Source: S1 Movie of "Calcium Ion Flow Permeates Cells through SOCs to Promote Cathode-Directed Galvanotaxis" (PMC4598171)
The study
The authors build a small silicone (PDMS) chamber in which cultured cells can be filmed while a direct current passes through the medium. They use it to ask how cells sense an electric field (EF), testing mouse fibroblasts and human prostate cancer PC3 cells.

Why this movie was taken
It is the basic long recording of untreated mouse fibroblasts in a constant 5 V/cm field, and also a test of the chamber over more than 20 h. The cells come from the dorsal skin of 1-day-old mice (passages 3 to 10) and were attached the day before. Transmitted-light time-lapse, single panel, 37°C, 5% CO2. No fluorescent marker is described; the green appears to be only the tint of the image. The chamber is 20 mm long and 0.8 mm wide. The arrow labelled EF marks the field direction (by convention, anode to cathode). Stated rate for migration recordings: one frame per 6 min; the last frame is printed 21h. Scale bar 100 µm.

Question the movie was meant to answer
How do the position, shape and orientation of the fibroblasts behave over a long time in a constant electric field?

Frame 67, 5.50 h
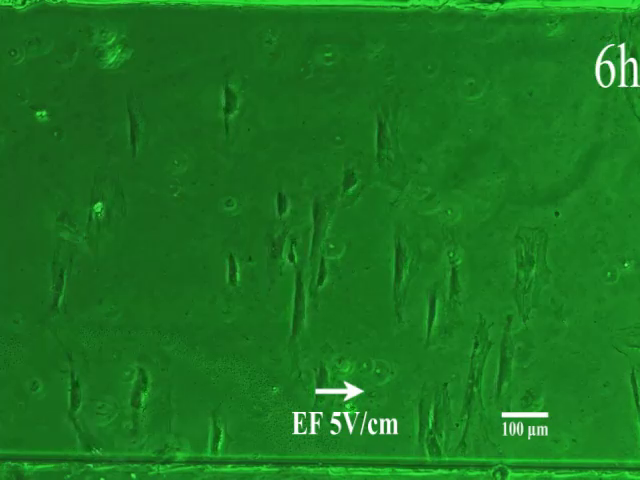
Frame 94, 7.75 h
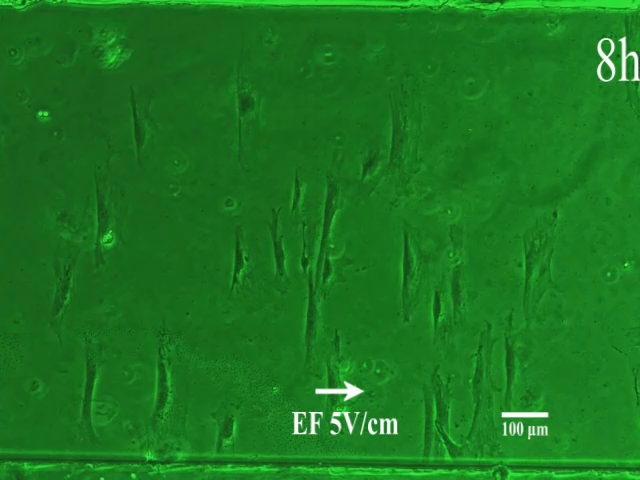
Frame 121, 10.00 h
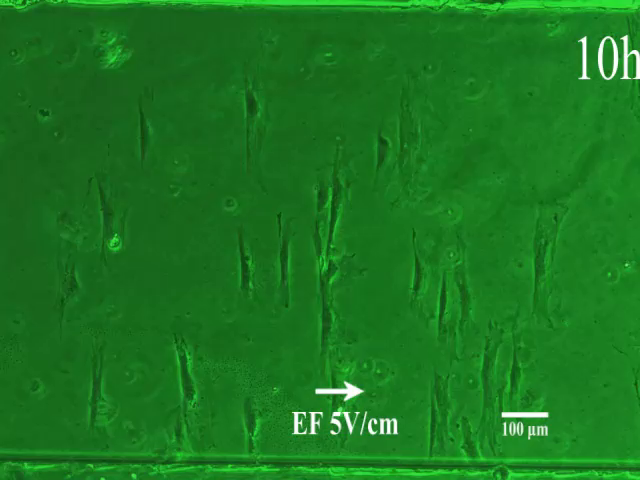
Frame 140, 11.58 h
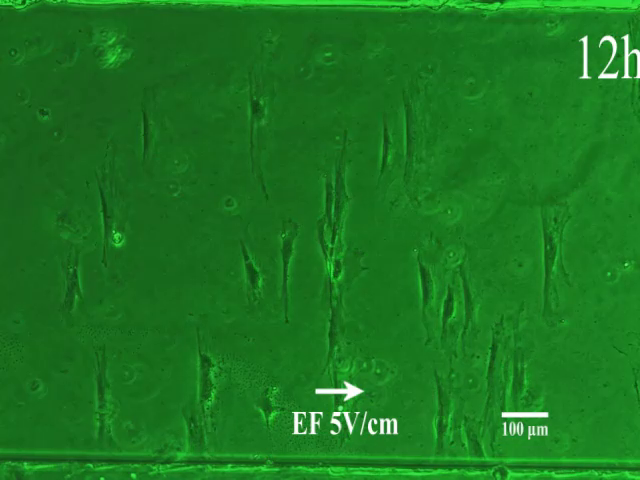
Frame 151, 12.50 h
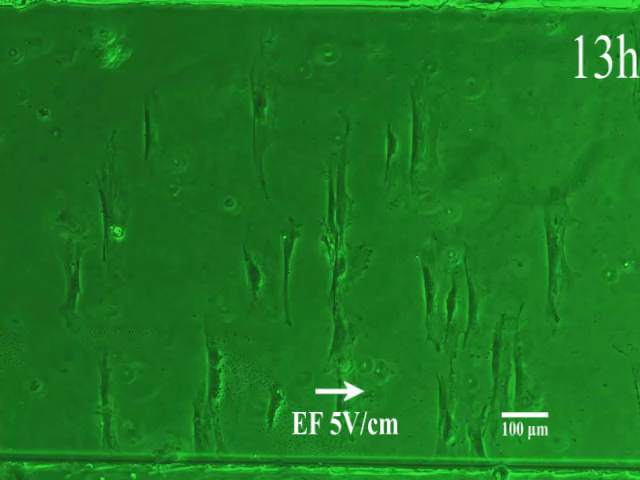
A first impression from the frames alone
A refractile body rides along a fibroblast's long axis, reverses, and finally dims into the cell. The notes treat debris as fixed, but this body moves. It changes little for about 5 h. Between about 5.5 and 8 h it shifts toward the lower wall by roughly 60 µm, at right angles to the field. From about 11 to 18 h it goes slowly back, while drifting toward the presumed cathode with its host. Late on it is less bright and hard to separate from the cell body. Beads held on a cell surface are known to be moved by cortical actin flow. Here flow along the two arms of a sideways-moving cell may compete and then switch, and the dimming could be engulfment of a dying cell. Alternatively the body is a weakly attached living cell. Distances are read by eye from contact sheets.

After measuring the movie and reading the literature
Bright body moves beside fibroblast, returns, breaks up
In one recording of mouse skin fibroblasts in an electric field, a single bright round body, perhaps a dead cell, moved about 70-85 µm across the field beside a fibroblast, came back over the next 8 h, and on the way broke into bright grains.

Three tests this claim needs could not be run: whether the body is dead, whether it ends inside the cell, and whether the field matters. The movie has no label, and no field-free fibroblast movie is listed. A fourth, the body's position relative to its host, was run and partly went against the claim.

What is seen is one body in one movie. A bright, round object beside a fibroblast near the anodal end stays almost still for 5 h, then moves 31 px toward the lower wall between 5.5 and 8 h (67 µm by the scale bar, 55 µm by the channel width). It is lowest near 10 h and returns 42 px by 18.7 h, having drifted 32 px toward the cathode overall. Other thresholds give the same path until break-up, and static marks move less than 2 px.

Much of this is not travel along the cell. The host's dark body can be measured only between 6.7 and 16.2 h. There the body moves outward by about 17-19 px against it, then back by about 10 px, and from 14.2 h the two rise together. Before and after, the host is too faint to say on which side of its centre the body lies. The fixed-position refutation therefore fails for about 6.7-10 h, while the later reversal is only partly the body's own.

It does not simply dim. From 14.3 h a grain separates; the rest becomes a ring, then grains around one dark spindle. Peak contrast falls to 76 and recovers to 93 from an initial 101. A fixed speck lost most of its brightness in one step, so dimming is no evidence of uptake.

A dying cell carried and broken up by a fibroblast is the likeliest account (about 45%), because skin fibroblast lines engulf dead cells and astrocytes gather corpses before ingesting them. A live cell that re-spreads (30%) gained weight, since the host cannot be followed across the moment when the final spindle appears. Break-up on the outer surface (20%) also fits. Competing actin flows are unsupported: the body is slower than beads on fibroblasts, and its measured outward shift is away from the cell body.

Four other fibroblast movies gave no clear repeat and one ambiguous particle. The paper's text, as read, and all eight figures do not mention the body. It is one anecdote of a known kind.

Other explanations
1. A rounded living cell that re-spreads beside or over the host, about 30% (raised). For: f182-224 shows an oval of bright grains with dark material above and below, like a flattening cell; the host cannot be followed through f207-213 and the dark spindle re-appears some 30-40 px lower (y 191-196 to 229-232), so the final spindle might be the re-spread body. Against: only one dark spindle at the end, and x is continuous with the host (112 at f195, 115 at f219, 118 at f231).
2. Corpse or debris that breaks up on the outer surface and is never engulfed, about 20%. Grains stay bright to the last frame. Not testable in transmitted light.
3. Host movement alone with a passively attached body, about 3% as a complete account. For: after f171 body and host move together. Against: a 17-19 px shift relative to the host at f81-123 while the host stays near y 207-211.
4. Drift, direct field or fluid drag, codec artefact, about 2%. Against: motion is across the field and reverses; static marks stay within 1.8 px.

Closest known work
Nearest opened: PMC3312890, time-lapse of astrocyte processes adhering to dead cells, gathering them toward the cell body and ingesting them. Same: non-professional cell displaces a corpse. Differs: astrocytes, no field, inward only. Left as new: only one example beside a field-aligned fibroblast, with an outward shift and partial return.
PMC6695441 (opened): 21 normal lines including skin fibroblasts (4.4-8.0%) engulf necrotic cells; counts, no trajectory.
PMC5299216 (opened): beads on 3T3 lamellipodia carried toward the nucleus at 46.6 nm/s; faster, no reversal, no field.
PMC5712531 (opened): review; such cells may take hours to respond to a corpse.
PMC5624876, PMC6112078, PMC10452584 (not opened): entosis stages and galvanotaxis, leads only.

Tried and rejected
My own first reading, that the body crosses the host centre twice: withdrawn after host segmentation. The earlier host-band profile had looked steadier because it averaged over unrelated dark structure; it had outliers at f55 and after f200. Drift: excluded by static marks. Two bodies by track jump: not supported, three more thresholds follow one object to the break-up. Digital saturation: raw maxima below 255. First control coordinates were mis-scaled and redone. Rise in integrated brightness late includes the host's phase halo. Literature searches on cargo movement on cells in fields and on arms pushing apoptotic targets gave no match. Not runnable here: death, nuclear, actin or phagosome labels; field-free control.

